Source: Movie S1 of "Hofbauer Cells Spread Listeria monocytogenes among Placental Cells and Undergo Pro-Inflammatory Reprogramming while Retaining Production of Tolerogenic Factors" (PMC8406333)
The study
The authors isolate Hofbauer cells, the fetal macrophages of the placenta, from healthy human term placentas, infect them in culture with the bacterium L. monocytogenes, and test how the cells and bacteria affect each other, with or without prior IFN-γ/LPS stimulation.

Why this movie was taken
It is the untreated condition (no IFN-γ/LPS); another movie shows stimulated cells. Cells were infected for 30 min at 5 bacteria per cell, then kept in gentamicin, which kills bacteria outside cells. The bacteria carry pactA-RFP, a red fluorescent protein reporter expressed once they reach the host cell cytosol; it is shown here in green. Grey is phase contrast, showing the cells. Single panel, wide-field Z series, 40× objective, one image per minute for 120 min, from 4 to 6 h post-infection. The stamp at top left is minutes of filming (00 to 120). Scale bar 40 µm.

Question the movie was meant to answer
What happens over two hours to the number, position and behaviour of the fluorescent bacteria in and around untreated Hofbauer cells?

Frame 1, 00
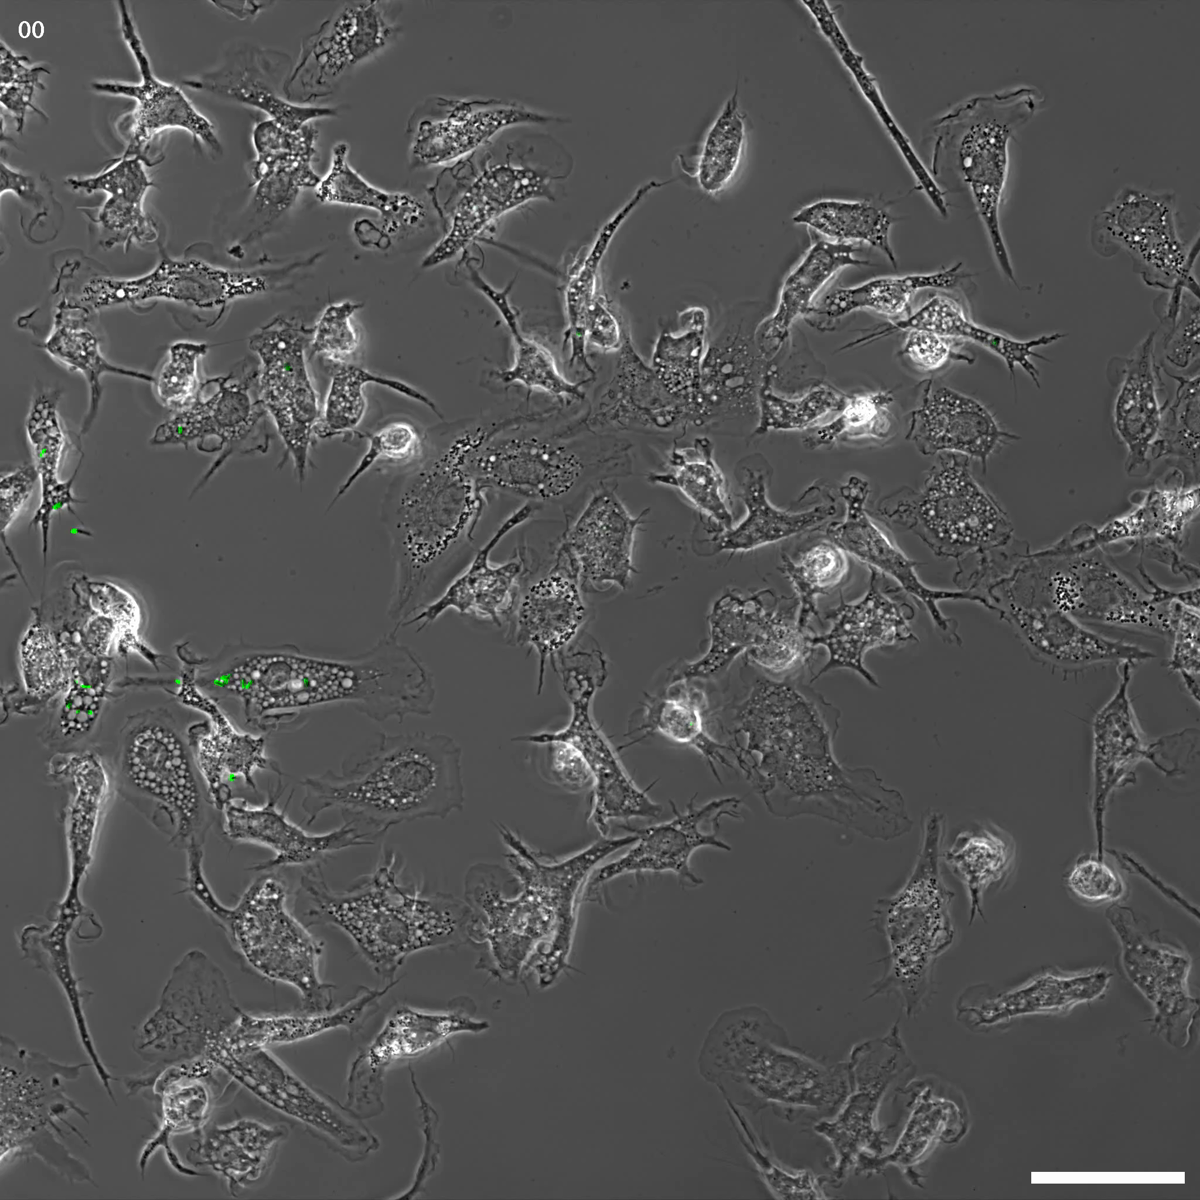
Hofbauer cells, the fetal macrophages of the placental villus, are facing an intracellular pathogen that a phagocyte would normally engulf and destroy. In other macrophages, Listeria escapes the phagosome using the pore-forming toxin listeriolysin O and phospholipases, then multiplies in the cytosol. Cytosolic entry activates the regulator PrfA and switches on *actA*, whose product recruits Arp2/3 to build the actin tails that push bacteria through the cytoplasm and into neighbours. The pactA-RFP signal therefore marks bacteria that have probably reached the cytosol; bacteria still held in phagosomes or already killed would be largely unseen. Because gentamicin suppresses extracellular growth, new bacteria should arise mainly inside cells. The movie tests whether unstimulated cells contain these bacteria or let them multiply and spread.

At 4 h post-infection, a minority of cells carry reporter-positive bacteria. A few neighbouring cells hold several rods or clusters, others only one or two faint spots, and most show none, so escape into the cytosol is so far uneven. One bright rod lies just beyond a slender cell's body with a straight dark strand, about 4 µm long, behind it. That is probably a phase-dense actin tail inside a thin host protrusion, so at least this bacterium already seems to be self-propelled. Most macrophages remain spread, with ruffled margins, long processes and many vacuoles, a common Hofbauer feature; some are rounded, but without signal there, infection cannot be blamed.

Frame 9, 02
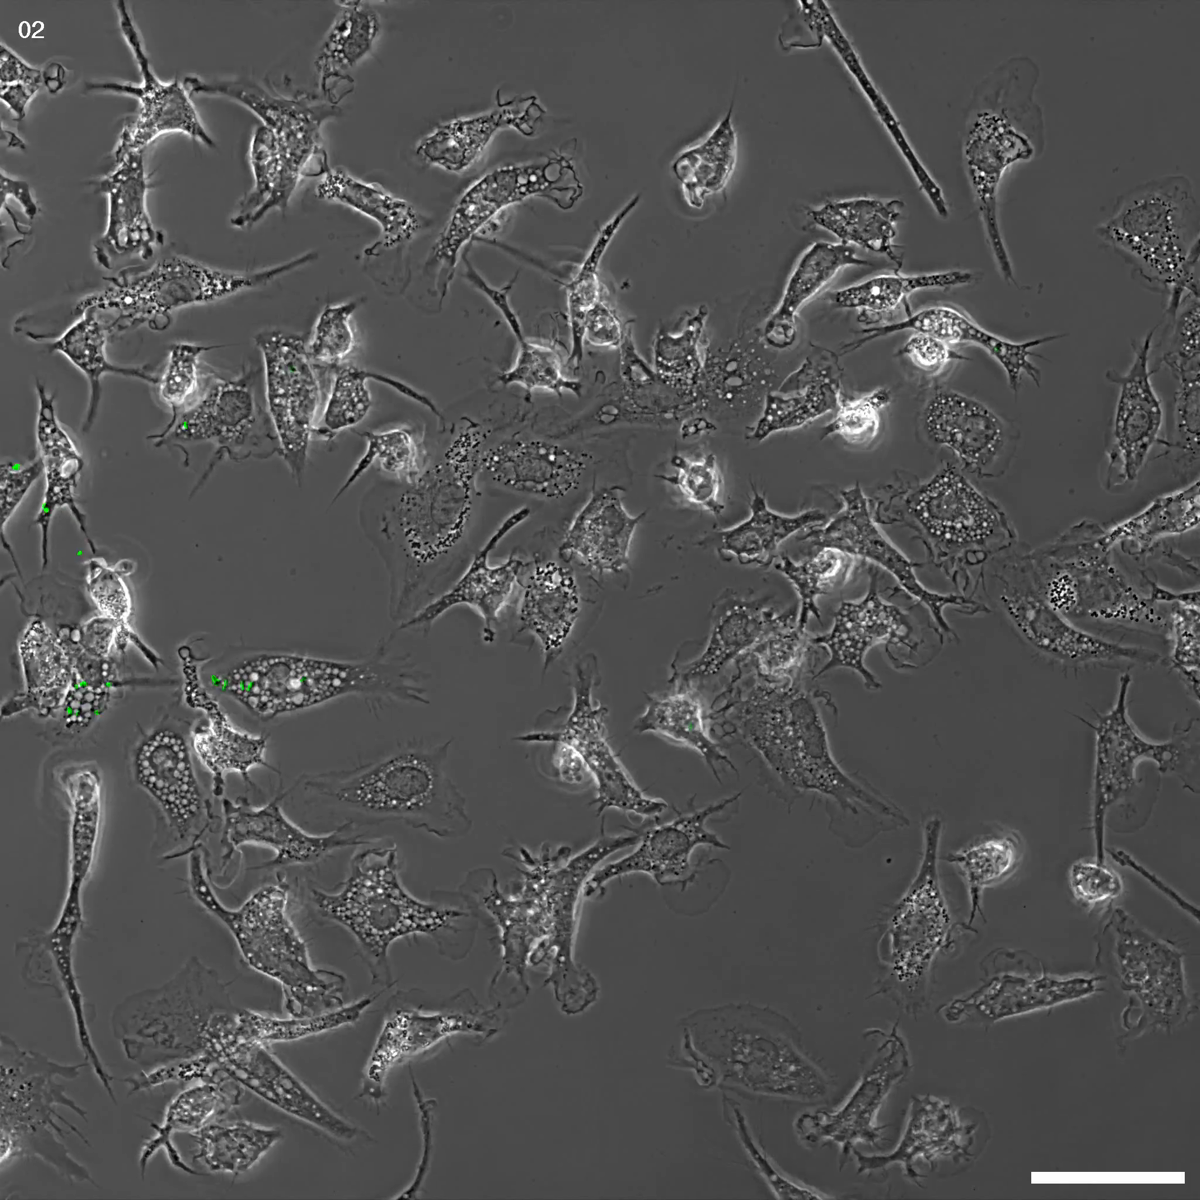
The cytosolic bacteria seem to be changing position faster than they could multiply, consistent with ActA-driven motility, while their host macrophages keep crawling and ruffling. In the slender infected cell, the upper reporter signal is gone within a minute and the lower group persists; by 02 bright signal appears in the adjacent cell. Those sites lie about 8 µm apart, within reach of actin-propelled Listeria in other cells, but no crossing is visible, and a bacterium rising into focus could look the same. The rod with the dark strand shifts only about 5 µm, as a process of the slender cell and ruffles of a rounded neighbour come close, but no uptake is seen.

The elongated, heavily infected macrophage has a thin rear process that runs beneath a neighbour toward a vacuole-rich infected cell. Signal sits on it where the neighbour crosses at 00, and by 01 signal lies about 17 µm farther along, which would be fast actin-driven transport if it is one bacterium. Elsewhere the most heavily infected cells keep their clusters, one cell loses its spot and a rounded cell gains a faint one, so there is no clear net growth, as expected for two minutes.

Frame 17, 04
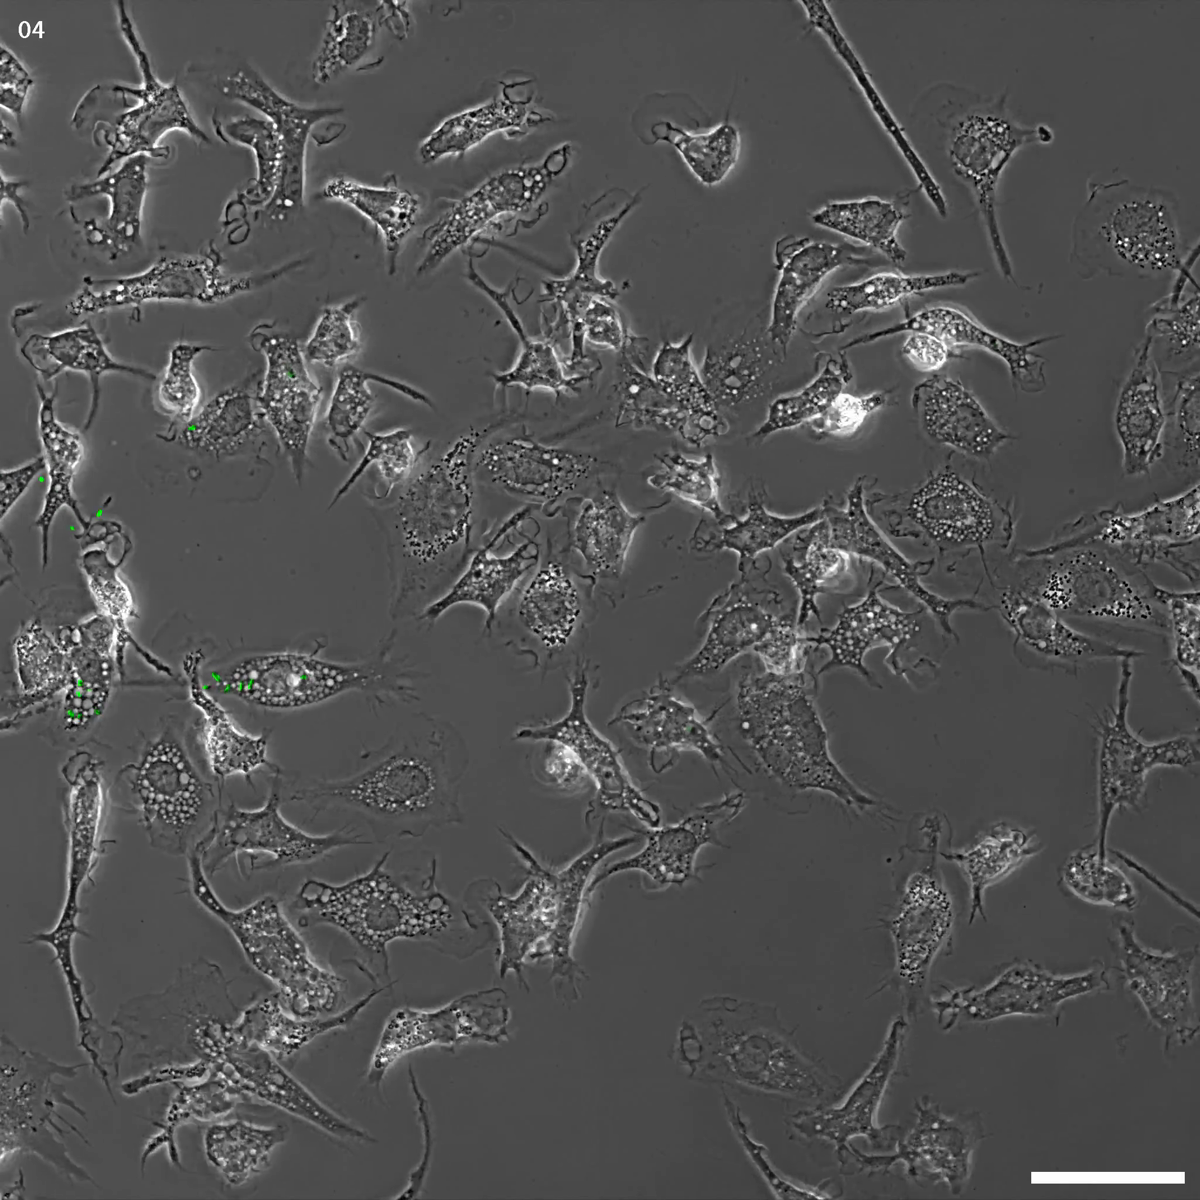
The bacteria near the slender macrophage are still being redistributed rather than visibly increasing, and at least one looks self-propelled. That cell's lower reporter group is no longer where it was, and signal now sits at its contact with the neighbour on its outer side, while the neighbour's bright spot from 02 has gone. The site would suit actin-driven spread, but identities cannot be followed at this spacing, and the brief spot at 02 is weak evidence of transfer.

The lone rod's site has also emptied. Beyond the slender cell's lower process a rod at 03 and again at 04 has a straight dark strand behind it, pointing back away from its direction of travel toward the rounded neighbour. This is probably an actin tail, perhaps in a protrusion too thin to see, and argues against a dead bacterium drifting outside cells. The neighbour's ruffles now reach toward it, without visible engulfment.

The two most heavily infected cells retain their clusters, with no clear growth; faint spots elsewhere have vanished. A signal-free rounded macrophage flattens and extends its margin, so rounding here can be reversible shape change rather than death.

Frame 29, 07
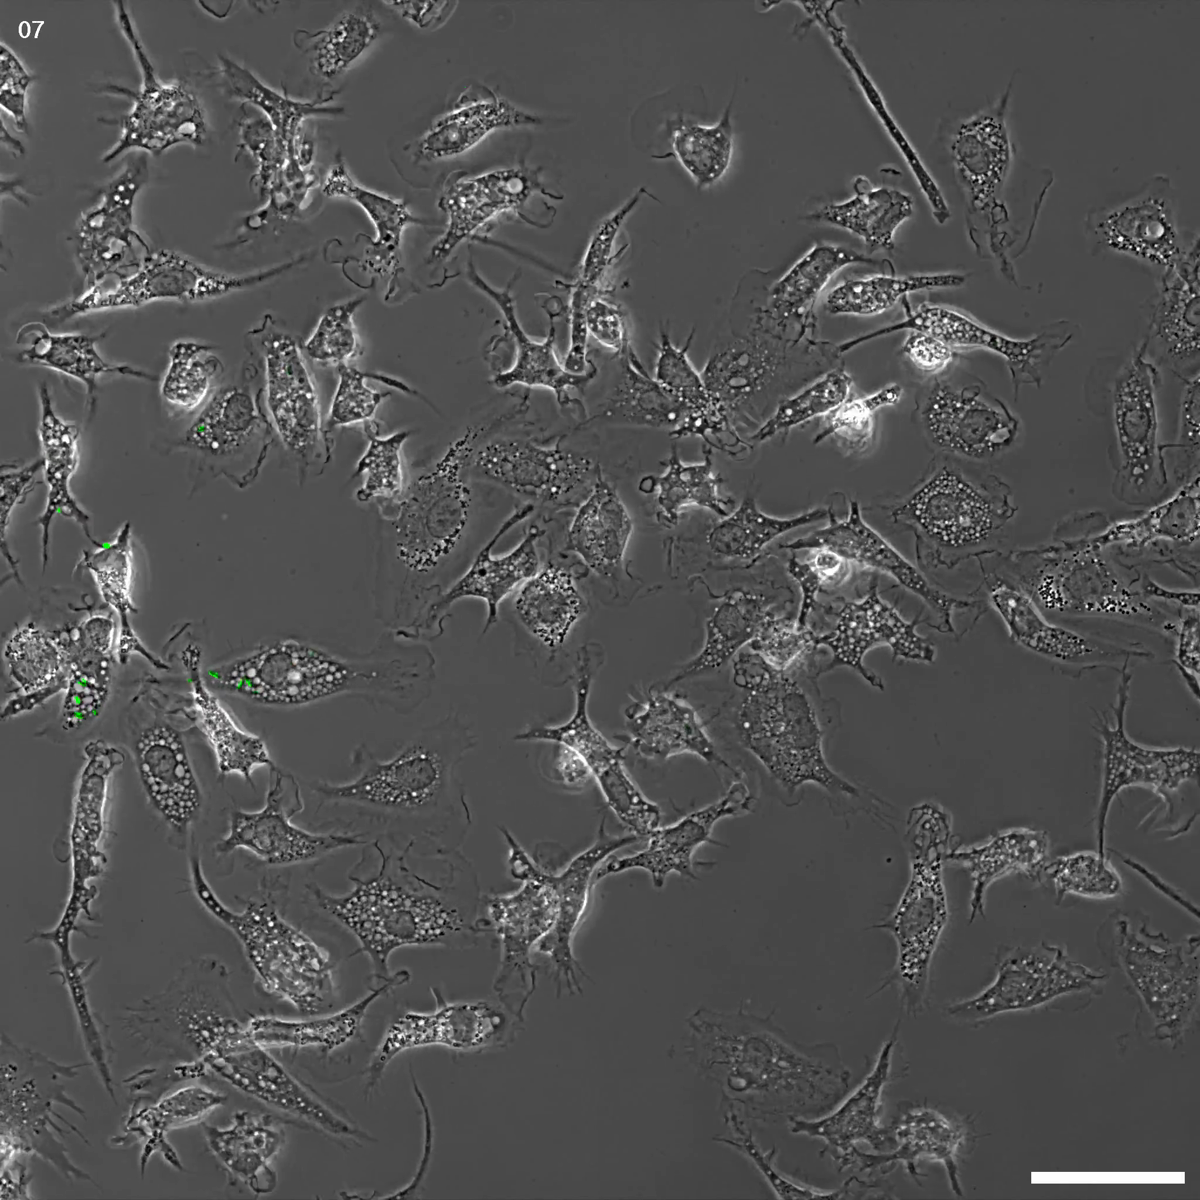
The bacteria around the slender macrophage keep moving without clearly multiplying, and one now lies at the contact between two host cells. Signal reappears in the slender cell's body at 05 and is gone by 06, while a spot stays in or near its lower process. Just beyond that process, signal moves about 5 µm per minute if it is one bacterium, a pace that actin-driven Listeria reach in other cells. At 06 it sits at the end of a thin dark strand, perhaps a host protrusion. By 07 it lies at the margin of the ruffling neighbour, which has extended a pointed process there. This could be the start of cell-to-cell spread, uptake of an outside bacterium, or simple surface contact; internalisation is not shown.

The two heavily infected cells keep their clusters, though the elongated one shows fewer spots, so loss of focus or signal remains possible. Most macrophages stay reporter-negative and actively reshape, showing no sign of widespread death.

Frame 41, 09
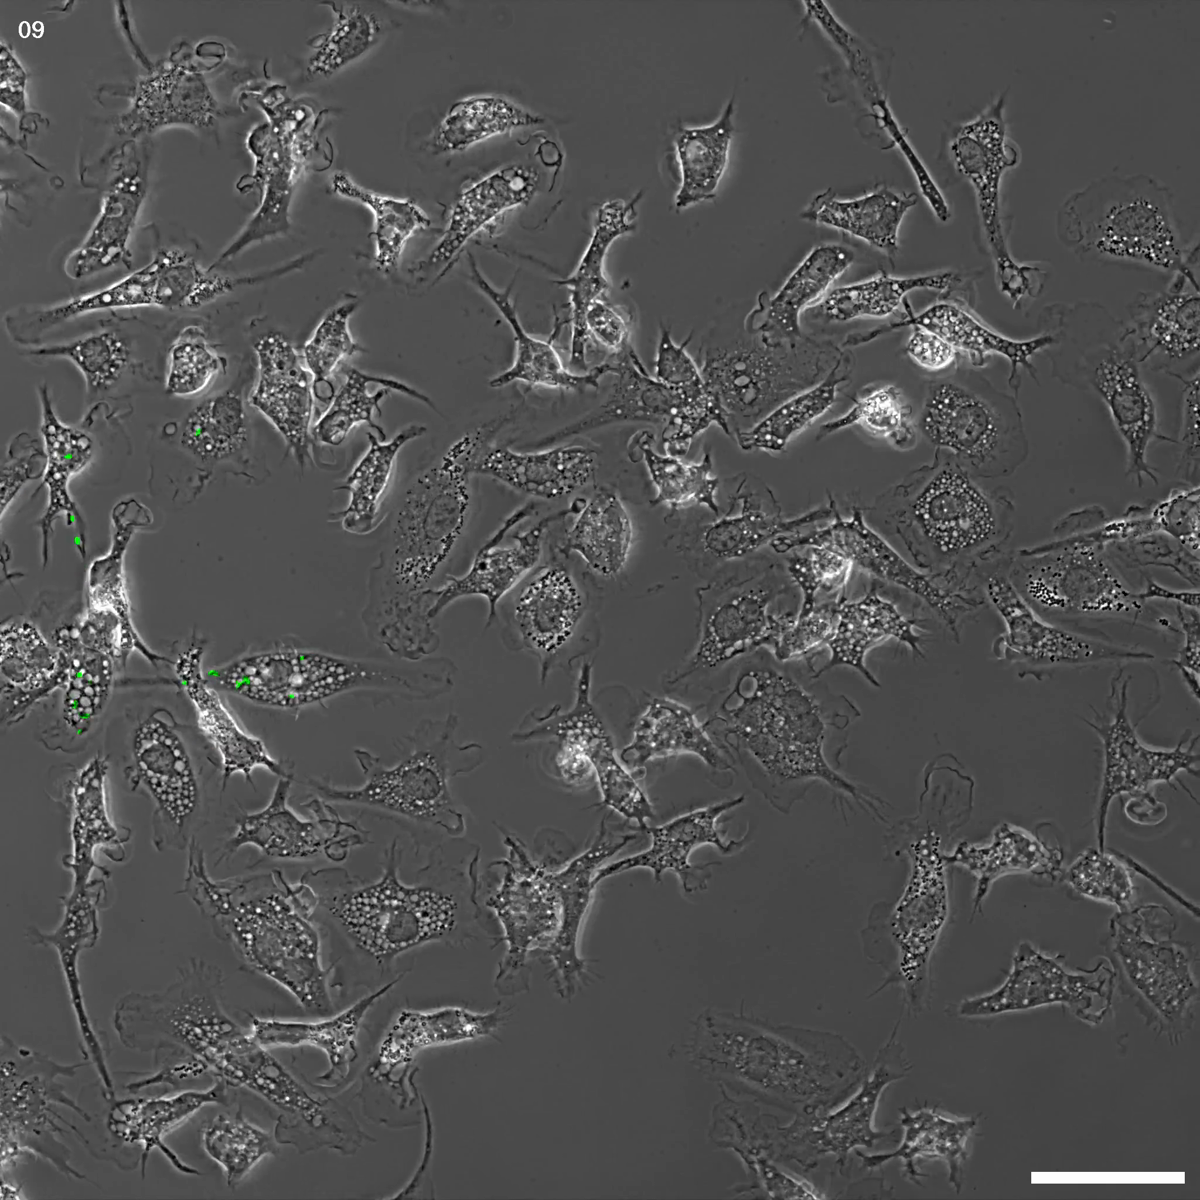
The infected macrophages' bacteria are being redistributed through their hosts, which again suggests actin-driven motility more than growth. In the elongated, heavily infected cell, reporter-positive rods still crowd one end, but others now lie around the vacuole-rich middle, 10-15 µm away. Its apparent loss of spots at 07 was therefore probably focus or movement, not killing. From the crowded end a bacterium has entered the cell's rear process, where it has stayed close to the point at which a neighbouring macrophage crosses over. That signal lies along the dark process on both sides of the neighbour, so it is probably still in the elongated cell rather than transferred. A second signal appears only briefly at the neighbour's lower margin.

The slender cell again has signal in its body and two bright groups along its lower process, one beside a short dark strand. The ruffling neighbour's marginal signal moved down its edge, at the end of a thin strand from the slender cell, then vanished as the ruffling cell lengthened, so the contact at 07 did not lead to visible, stable internalisation. The vacuolated host keeps its bacteria, with no clear increase, and uninfected cells remain actively motile.

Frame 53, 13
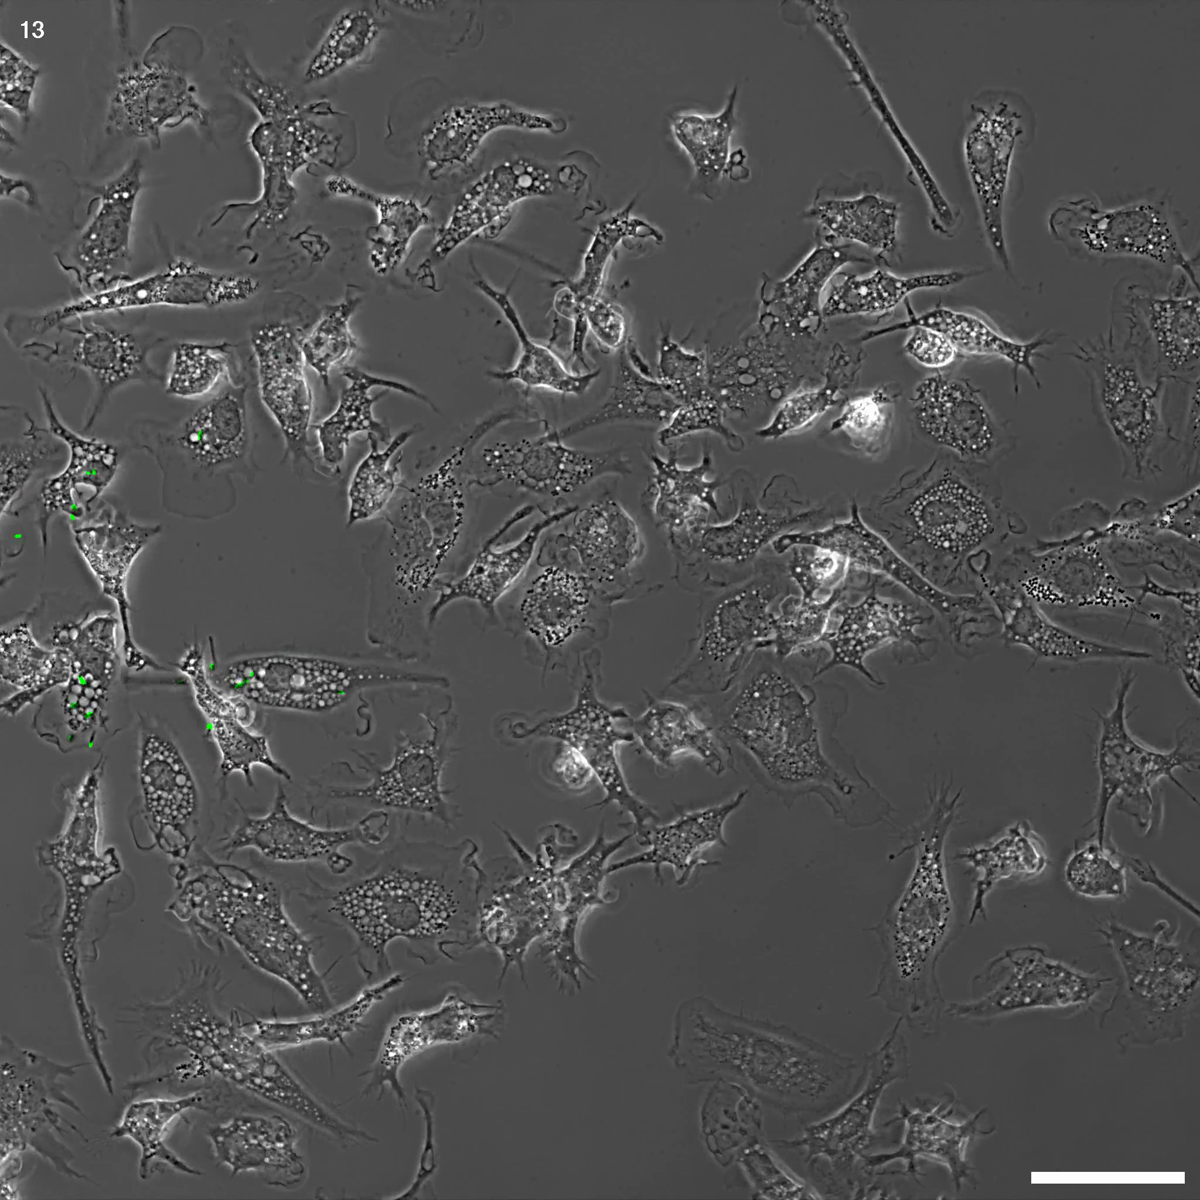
The reporter-positive bacteria are still changing place far more than number. The signal near the neighbour's tip now lies within the elongated host's rear process, just beyond the neighbour, so it says little about spread. A separate signal has returned at the neighbour's lower margin by 12 and is still there at 13. That could be a bacterium entering this macrophage or one on its surface.

The slender cell's body has widened, with bacteria over its nuclear region. At 13 another group lies at its lower edge, beside a dark loop, where the ruffling neighbour, now fanned out, touches it again. Crossing or engulfment is not visible. One spot lies some 15 µm away, beyond any clear cell body, but a curved dark strand trails from it. It is therefore probably an actin-driven bacterium in a thin protrusion, not one adrift.

By contrast, a single spot stays beside a large vacuole while its host spreads a thin lamella, so not all bacteria are travelling at once. The heavily vacuolated host now has signal at its lower edge. Reporter-negative cells keep ruffling and reshaping.

